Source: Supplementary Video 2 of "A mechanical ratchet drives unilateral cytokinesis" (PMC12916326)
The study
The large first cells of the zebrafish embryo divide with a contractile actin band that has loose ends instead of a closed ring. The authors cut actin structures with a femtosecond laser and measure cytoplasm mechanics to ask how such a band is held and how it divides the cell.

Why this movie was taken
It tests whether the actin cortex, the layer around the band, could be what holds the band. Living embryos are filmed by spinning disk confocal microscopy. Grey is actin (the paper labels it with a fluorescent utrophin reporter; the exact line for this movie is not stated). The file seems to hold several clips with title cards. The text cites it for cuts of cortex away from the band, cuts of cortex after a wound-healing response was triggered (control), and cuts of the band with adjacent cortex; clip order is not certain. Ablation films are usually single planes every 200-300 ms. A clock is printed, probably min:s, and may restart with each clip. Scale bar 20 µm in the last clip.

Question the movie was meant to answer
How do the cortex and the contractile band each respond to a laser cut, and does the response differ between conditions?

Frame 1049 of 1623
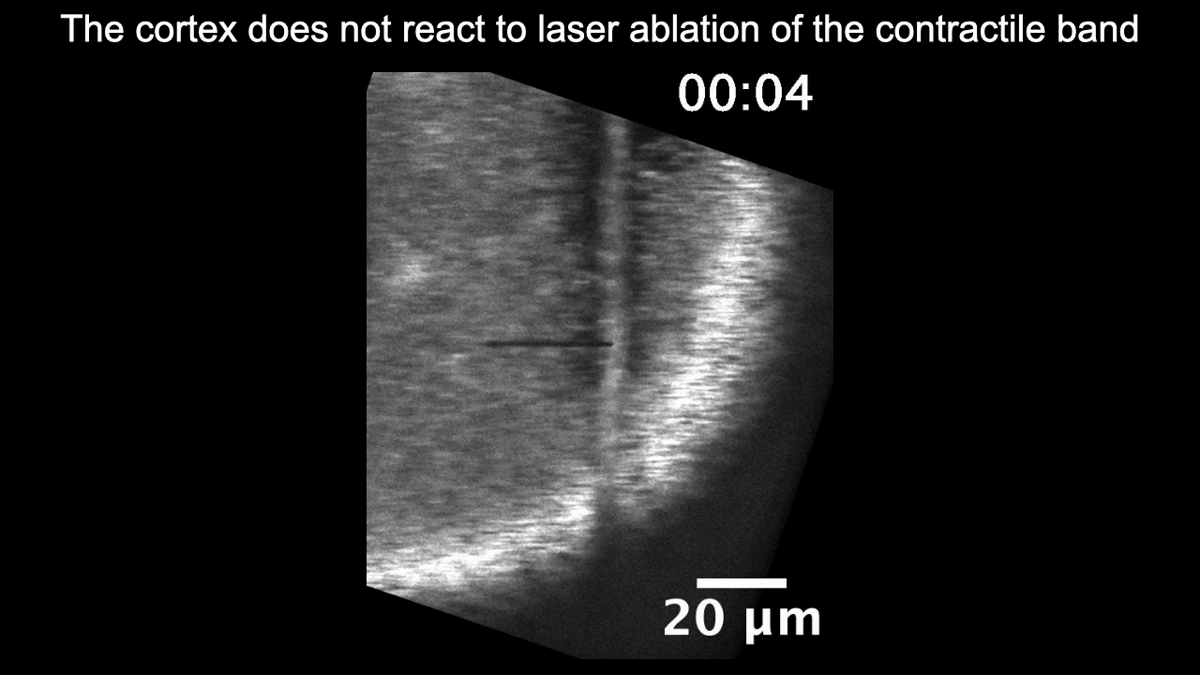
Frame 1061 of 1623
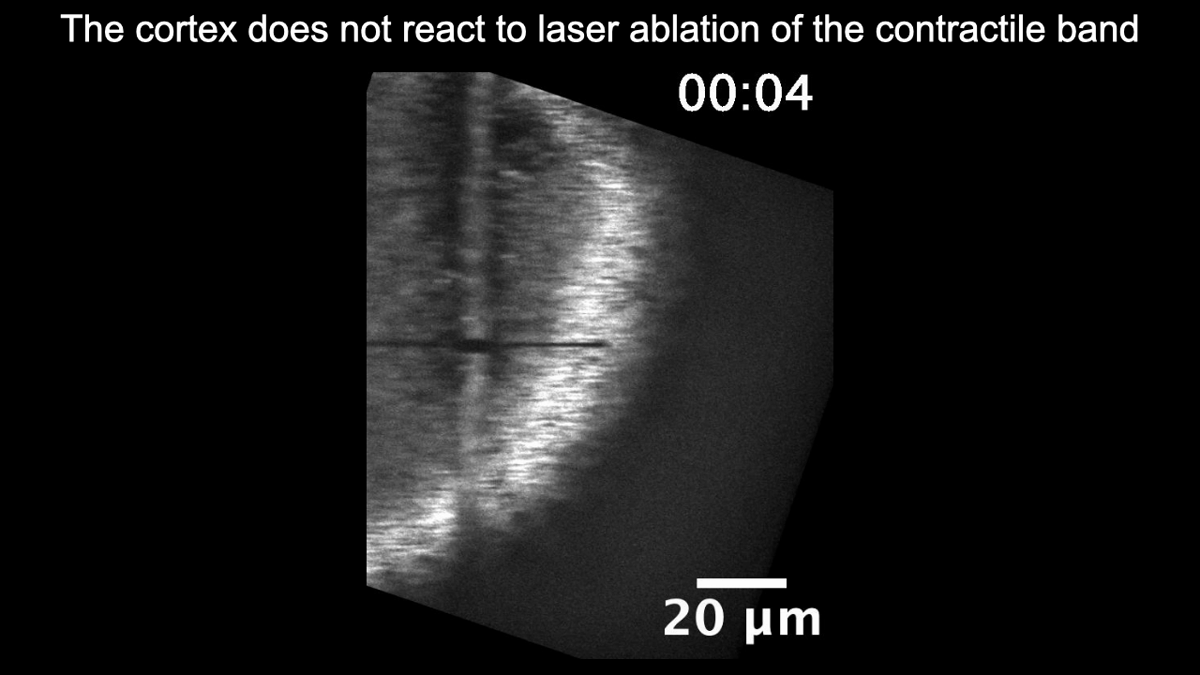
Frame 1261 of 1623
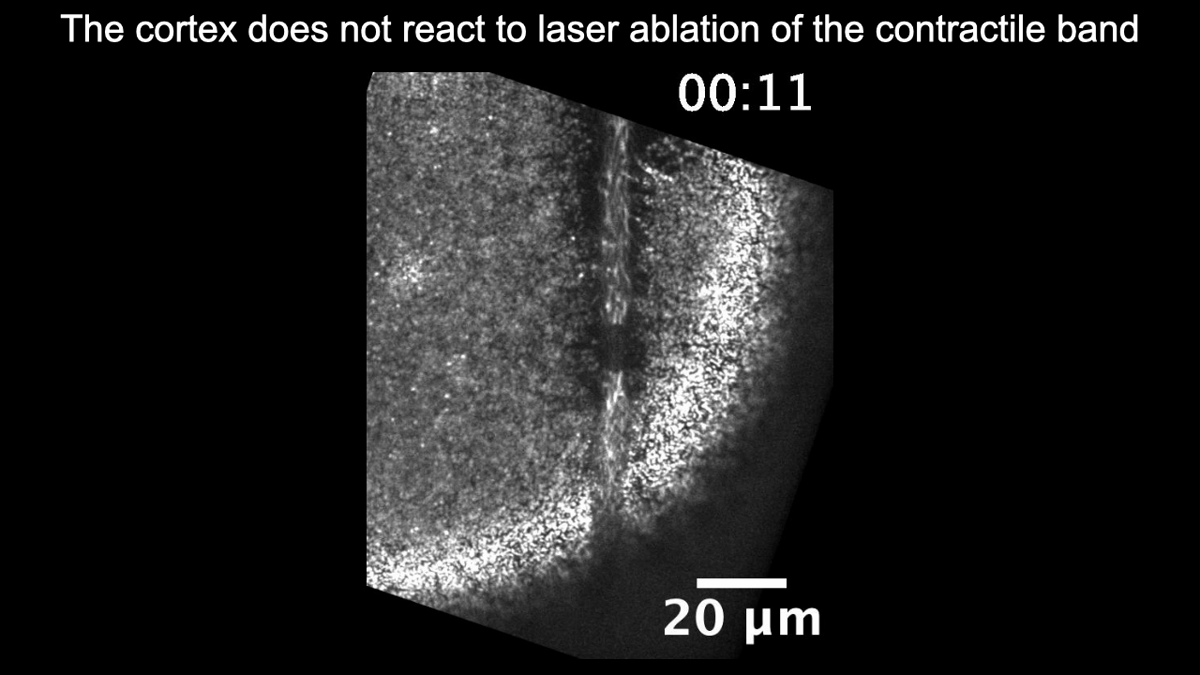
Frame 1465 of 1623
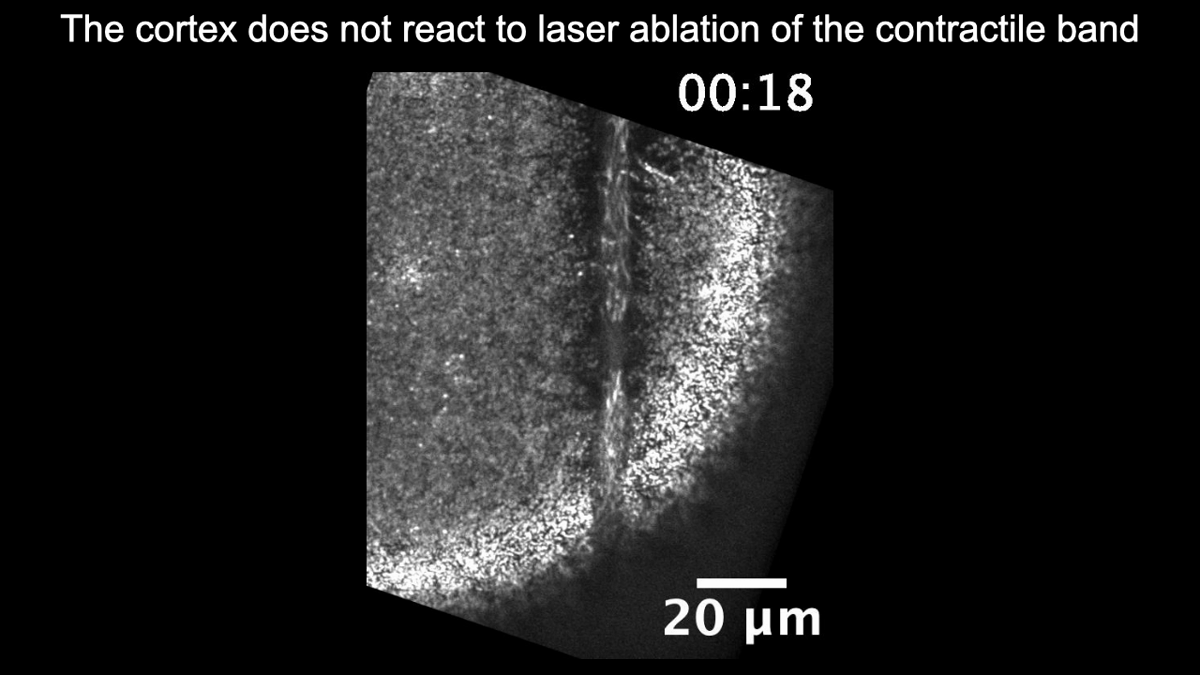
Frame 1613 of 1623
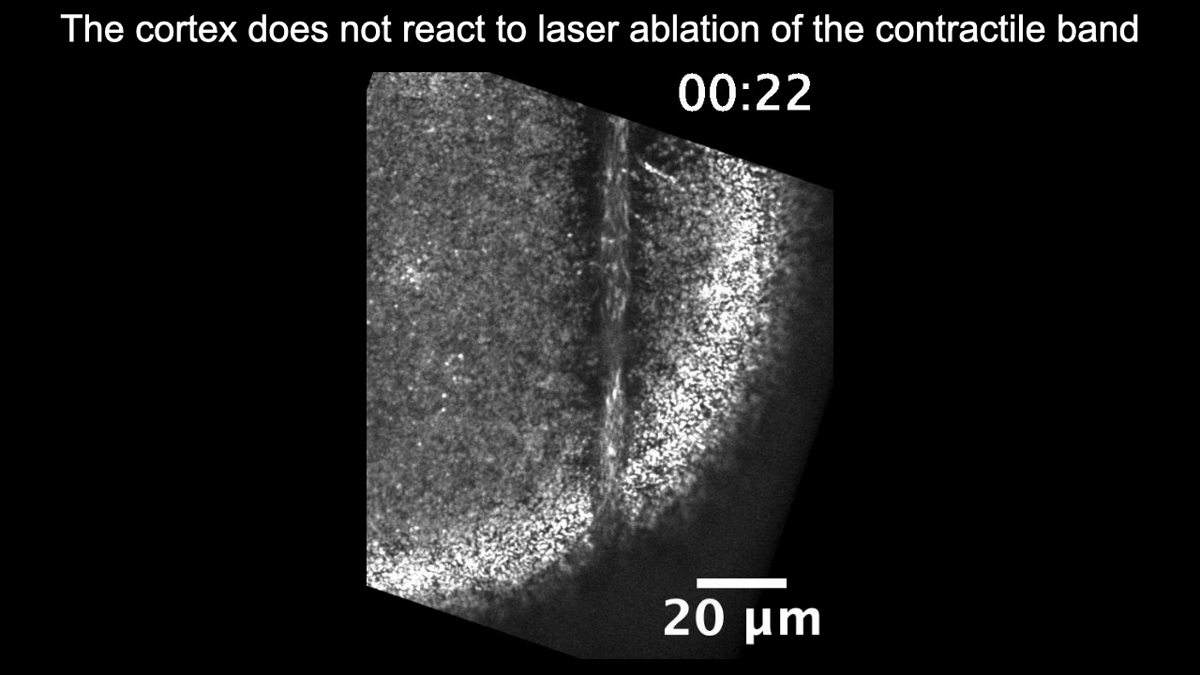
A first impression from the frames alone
Cortex beside the band is carried along with the recoiling ends and does not spring back. Seen: clusters near the band follow the nearer band end by roughly 1.5-2 µm, the shift fades to almost nothing by about 20 µm, and it persists to 00:22. The title card says the cortex does not react. Inference: distant cortex is slack, but near cortex is mechanically coupled to the band. The decay length could reflect shear through the cortex or a cytoplasmic layer deformed by the band. Lack of return suggests plastic or very slow recovery, or continued attachment.

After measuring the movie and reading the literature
Cut division band drags nearby surface layer along
In the two clips where it could be tracked, cutting the actin band that divides a zebrafish egg cell pulled apart the surface actin beside it, fading over roughly 5 to 10 micrometres, although the movie caption says this layer does not react; why it moves was not tested.

What is not tested comes first: no clip seen here cuts the band without microtubules, and none follows surface and deeper cytoplasm separately. So what carries the motion, and whether it is plastic, stays open.

The first zebrafish cells divide with an open actin band. The authors cut band and neighbouring cortex together to ask whether cortex holds the band. The caption says the cortex does not react. Close to the band, it does.

In this clip cortex above the cut moves up and cortex below moves down, with the band ends. Some 15-25 µm above the cut, the band moves about 3 µm by 18 s; cortex 6 µm aside 1.9-2.4 µm, at 11 µm 1.2-1.4 µm, at 18 µm 0.4 µm, and little beyond 27 µm. The opening decays over 9-10 µm overall, shorter beside the cut. Opposite signs rule out rigid drift.

'Does not spring back' is only half right. Upper cortex keeps going; lower cortex reverses and loses a third to two thirds of its shift, and all of it at 15-18 µm beside the lower end. That region was already flowing toward the band middle at about 0.1 µm/s before the cut, and the late motion resembles that flow resuming. Once the motion common to both halves is removed, the opening stays flat from about 7-10 s.

In the one other actin clip, Video 9, where the cut is about as wide as the band, the opening is about 1 µm at 8 µm and near zero by 18 µm. But just below that cut the raw motion follows weakly or not at all, and the opening appears only after removing a common drift of up to 1.9 µm. In Video 3 the mainly microtubule channel opens in 3 of 3 clips, 1.1-3.0 µm at 11 µm; the lower side of clip C is weak and some patches track poorly. Cortex cut alone shows no opening in the seconds tracked, with the first 1-2 s missing.

The simplest reading is that the band drags an attached layer with cortex riding along. That agrees with the paper, which reports microtubules near the band moving with it and says more carefully than its caption that cortex did not 'consistently' recoil. Fig. S2d shows this same clip, only to 00:07 and unmeasured.

What is left as new is a measured cortex opening in two clips: a modest addition to a reported mechanism. The deciding test is to track cortex and deeper granules together, with and without microtubules, in many embryos.

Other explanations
1. Stage drift, tilt or focus shift: about 4%. Opposite signs above and below; the 129 px stage jump precedes frame 1066; brightness falls only from about 86 to 81 after the cut. A local change of surface height near the band is not measured.
2. Recoil of the cortex's own tension, since the cut also crosses cortex: about 10%. Motion fades along the slit itself; cortex-only cut does not open in the seconds tracked, though its first 1-2 s are missing; Video 9 shows opening with a band-wide cut. Higher cortex tension near the band is not excluded.
3. Direct actin links in the cortical plane carry the shear: about 30% as main carrier. The actin-poor gap argues weakly against; microtubule-channel motion argues for a deeper layer. Not separable here.
4. Active flow resuming after the cut: explains the common upward motion and lower-side return (about 65%), not the opening of opposite sign.
5. Plastic deformation or very slow recovery: cannot tell, as the band stays shortened, healing and loaded.

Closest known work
Nearest, opened: PMC12916326 (source, by passage). Same cuts; reports microtubules beside the band moving with it and far ends held. Differs: states that cortex does not react / not consistently. Left as new: only the measured near-band cortex opening and its decay, in two clips.
PMC5673306 (opened by passage): human cells, cuts of equatorial cortex; adjacent cortex moves outward and exponentially, read as tension. Differs: the cut structure is itself cortex, no lateral decay beside a discrete band in passages read.
Not opened, search openings only: PMC6226289 (C. elegans cortical flow and viscosity), PMC10709429 and PMC6063732 (coupling of ring and cortical flow). PMC5166501 (recalled lead, ring ablation) could not be opened and is not evidence.

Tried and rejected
Rigid drift and focus as cause of the opening. Cortex's own tension, by cortex-only clip and Video 9; weakened, not excluded. A single fixed decay length: rejected, it changes along the band and between clips. 'No spring back' as a plain statement: rejected for the lower half. Direct pre/post matching in the cortex-only clip failed (poor matches). The wound clip shows motion and opening across the cut with the same tracker, a positive control. One run returned nothing and was rerun in lighter form. Not run: Video 11 tracking, uncut-band sham, depth-resolved tracking (not available).

